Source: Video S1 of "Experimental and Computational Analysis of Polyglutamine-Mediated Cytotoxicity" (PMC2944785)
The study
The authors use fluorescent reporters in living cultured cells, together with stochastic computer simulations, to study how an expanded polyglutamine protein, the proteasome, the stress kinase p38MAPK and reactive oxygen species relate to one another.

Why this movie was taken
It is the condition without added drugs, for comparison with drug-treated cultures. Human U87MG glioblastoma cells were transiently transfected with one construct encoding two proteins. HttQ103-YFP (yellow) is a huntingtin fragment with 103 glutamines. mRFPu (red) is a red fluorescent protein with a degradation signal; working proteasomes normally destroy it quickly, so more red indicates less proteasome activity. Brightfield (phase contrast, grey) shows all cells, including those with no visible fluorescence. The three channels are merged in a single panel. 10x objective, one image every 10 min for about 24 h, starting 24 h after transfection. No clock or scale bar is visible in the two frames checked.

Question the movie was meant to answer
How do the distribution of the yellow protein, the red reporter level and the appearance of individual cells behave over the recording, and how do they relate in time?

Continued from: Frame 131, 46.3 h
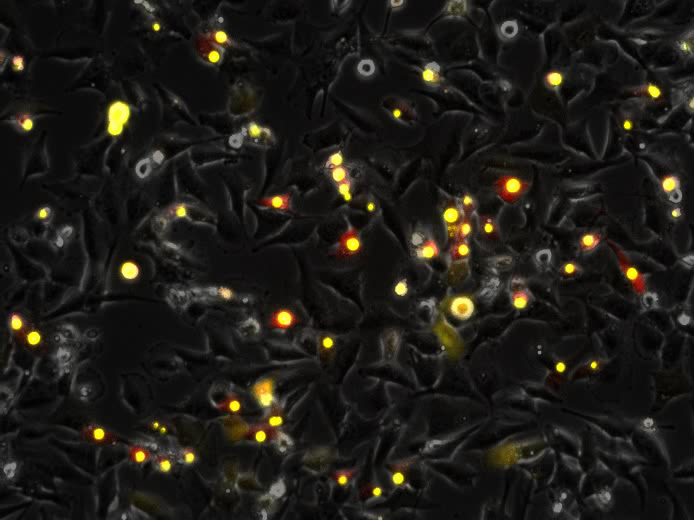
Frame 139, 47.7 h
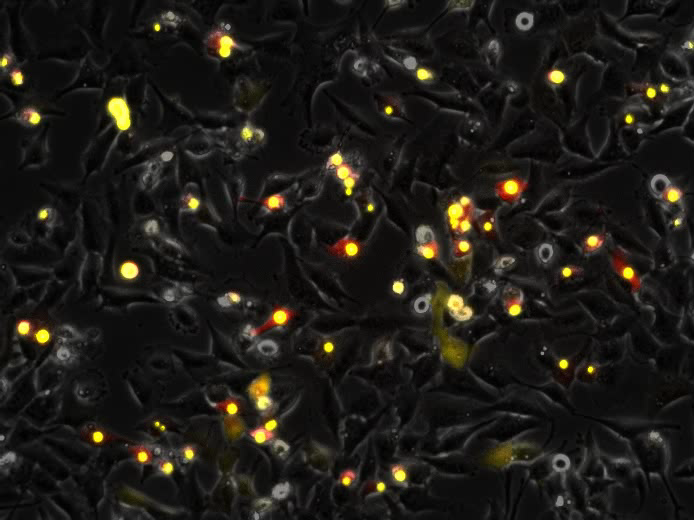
The rounded cell right of centre finally breaks up: it becomes irregular and lobed by 46.6-46.8 h and remains a cluster of unequal rounded lobes at 47.7 h. More than nine hours after rounding, this favours slow death or death after mitotic arrest, still without a distinct inclusion, though a delayed abnormal division is possible. Two YFP-negative round cells, one near the top and one at upper left, instead each split into a pair by 46.8-47.0 h and begin flattening by 47.7 h, as in normal mitosis.

No diffuse cell clearly nucleates, but the small HttQ103-YFP foci near the centre brighten and close up against the large inclusion into one lobed mass by 47.3 h, so aggregate mass around an old inclusion is still growing. The diffuse cell below the broken one lengthens while keeping its YFP soluble. At far upper right, the two foci separate again by 47.0 h, so their earlier meeting was overlap or brief contact, not fusion. The pair near the top left draws together.

The mRFPu-positive cell below left of centre extends a reporter-filled process by 47.5 h, so its second contraction was also reversible.

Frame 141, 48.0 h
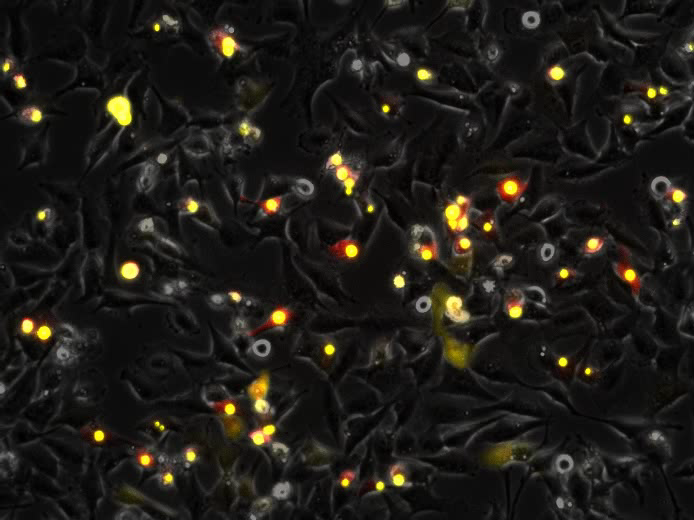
HttQ103-YFP distribution and mRFPu levels hold nearly steady in these last 20 minutes. No diffuse cell converts, and several still hold soluble protein. A dim cell at lower right has done so for the whole 24 h, so nucleation never reached every expressing cell; the long one below the broken cell brightened only after about 40 h and has had less time. The broken cell's unequal lobes stay clumped without respreading, which continues to favour death over a delayed division.

YFP-negative cells are still rounding: one beside the thin-tailed mRFPu-positive cell left of centre goes from spread to ring-like by 48.0 h, and another below left of centre becomes rounder. Both are smooth, which fits mitotic entry. Near the centre, a pale body against an mRFPu-positive inclusion-bearing cell turns granular and lobed, probably dying, though it could be that cell's own bleb.

Across the movie, inclusion formation was abrupt and usually survived for hours. mRFPu revealed during a collapse was already there, but in some inclusion-bearing cells it then climbed about two- to fivefold over the following 15-20 hours, while others, and the lower-right cell without an inclusion, stayed nearly flat. In those cells reporter accumulation follows the inclusion; what drives it is not shown.

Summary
Transfected U87MG cells make HttQ103-YFP faster than they clear it, and soluble protein persists until a rare nucleation event starts an inclusion. At 24.0 h most expressing cells hold diffuse YFP. From 25.0 h they convert one by one, usually draining the soluble pool within 10–40 minutes. Most brighter pools are consumed by about 36 h, but two bright rounded or compact cells convert only at 41.5–43.0 h. Dim cells convert in a cluster near 41 h. A few cells brighten late: one at lower left fills from about 38 h and converts at 44.1–44.2 h. Near the centre, small foci gather beside an existing inclusion from about 43.5 h and close up against it by 47.3 h. Some cells remain diffuse at 48.0 h.

As YFP leaves, mRFPu that was already present is unmasked. In some inclusion-bearing cells it then rises for many hours; in others it stays flat.

Most inclusion-bearing cells persist for hours, and some contract, respread or move. Others bleb and probably die. Diffuse cells and cells without visible YFP also round or fragment, while some YFP-negative round cells divide.

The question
The movie answers this for individual cells. Diffuse HttQ103-YFP collapses into lasting inclusions (24.0, 31.7 and 39.1 h; fast examples at 27.1–27.6 and 33.8–33.9 h). Where the signal is not saturated, mRFPu in excess of YFP does not jump at collapse. In three central converters it then grows about two- to fivefold over 15–20 h, more than body area can explain, so accumulation follows the inclusion there. Other converters stay nearly flat, as does a lower-right cell that never forms an inclusion. Some cells already show mRFPu before converting (24.0 h), so no single order holds for all. Causation is not shown: reduced proteasome activity is the likely reading, but continued synthesis could contribute. Other work also disagrees on the link; in R6/2 mouse neurons a similar reporter did not accumulate with inclusions (PMC2662425). Death follows neither signal closely: strongly mRFPu-positive cells survive to 48.0 h, while a diffuse cell fragments at 44.1 h.

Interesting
1. Waiting time varies widely even at high expression: very bright cells waited until 33.9 and 42.5 h, and two touching cells at upper right converted at 35.7 and 41.1 h, the second staying full while the first drained. This fits rare nucleation in each cell; in yeast, polyglutamine-expressing cells with the same concentration also split into aggregated and soluble groups (PMC10624427). I am confident of the variable waits, less so of any concentration effect. Measuring starting YFP, waiting time and capture rate in many cells would test it.

2. mRFPu rises after inclusion formation in some cells only. An inclusion might burden proteasomes, or these cells may simply go on making more reporter. The rise is measured; its cause is a guess, and only one inclusion-free cell was followed for comparison. A stable red protein from the same construct, with inclusion-free cells matched for expression, would separate the two.

3. A cell right of centre with soluble YFP rounds at 31.4 h, relaxes undivided from about 32 h, rounds again at 37.5 h and breaks into unequal lobes at 46.6–46.8 h, never with a distinct inclusion. Soluble HttQ103, or proteasome impairment stabilising mitotic regulators, might cause repeated contraction, arrest and death, though unrelated failure is possible. The two roundings are clear; mitotic arrest is a guess from one cell. Histone, cyclin B and caspase reporters, compared with a short-polyglutamine control, would test it.

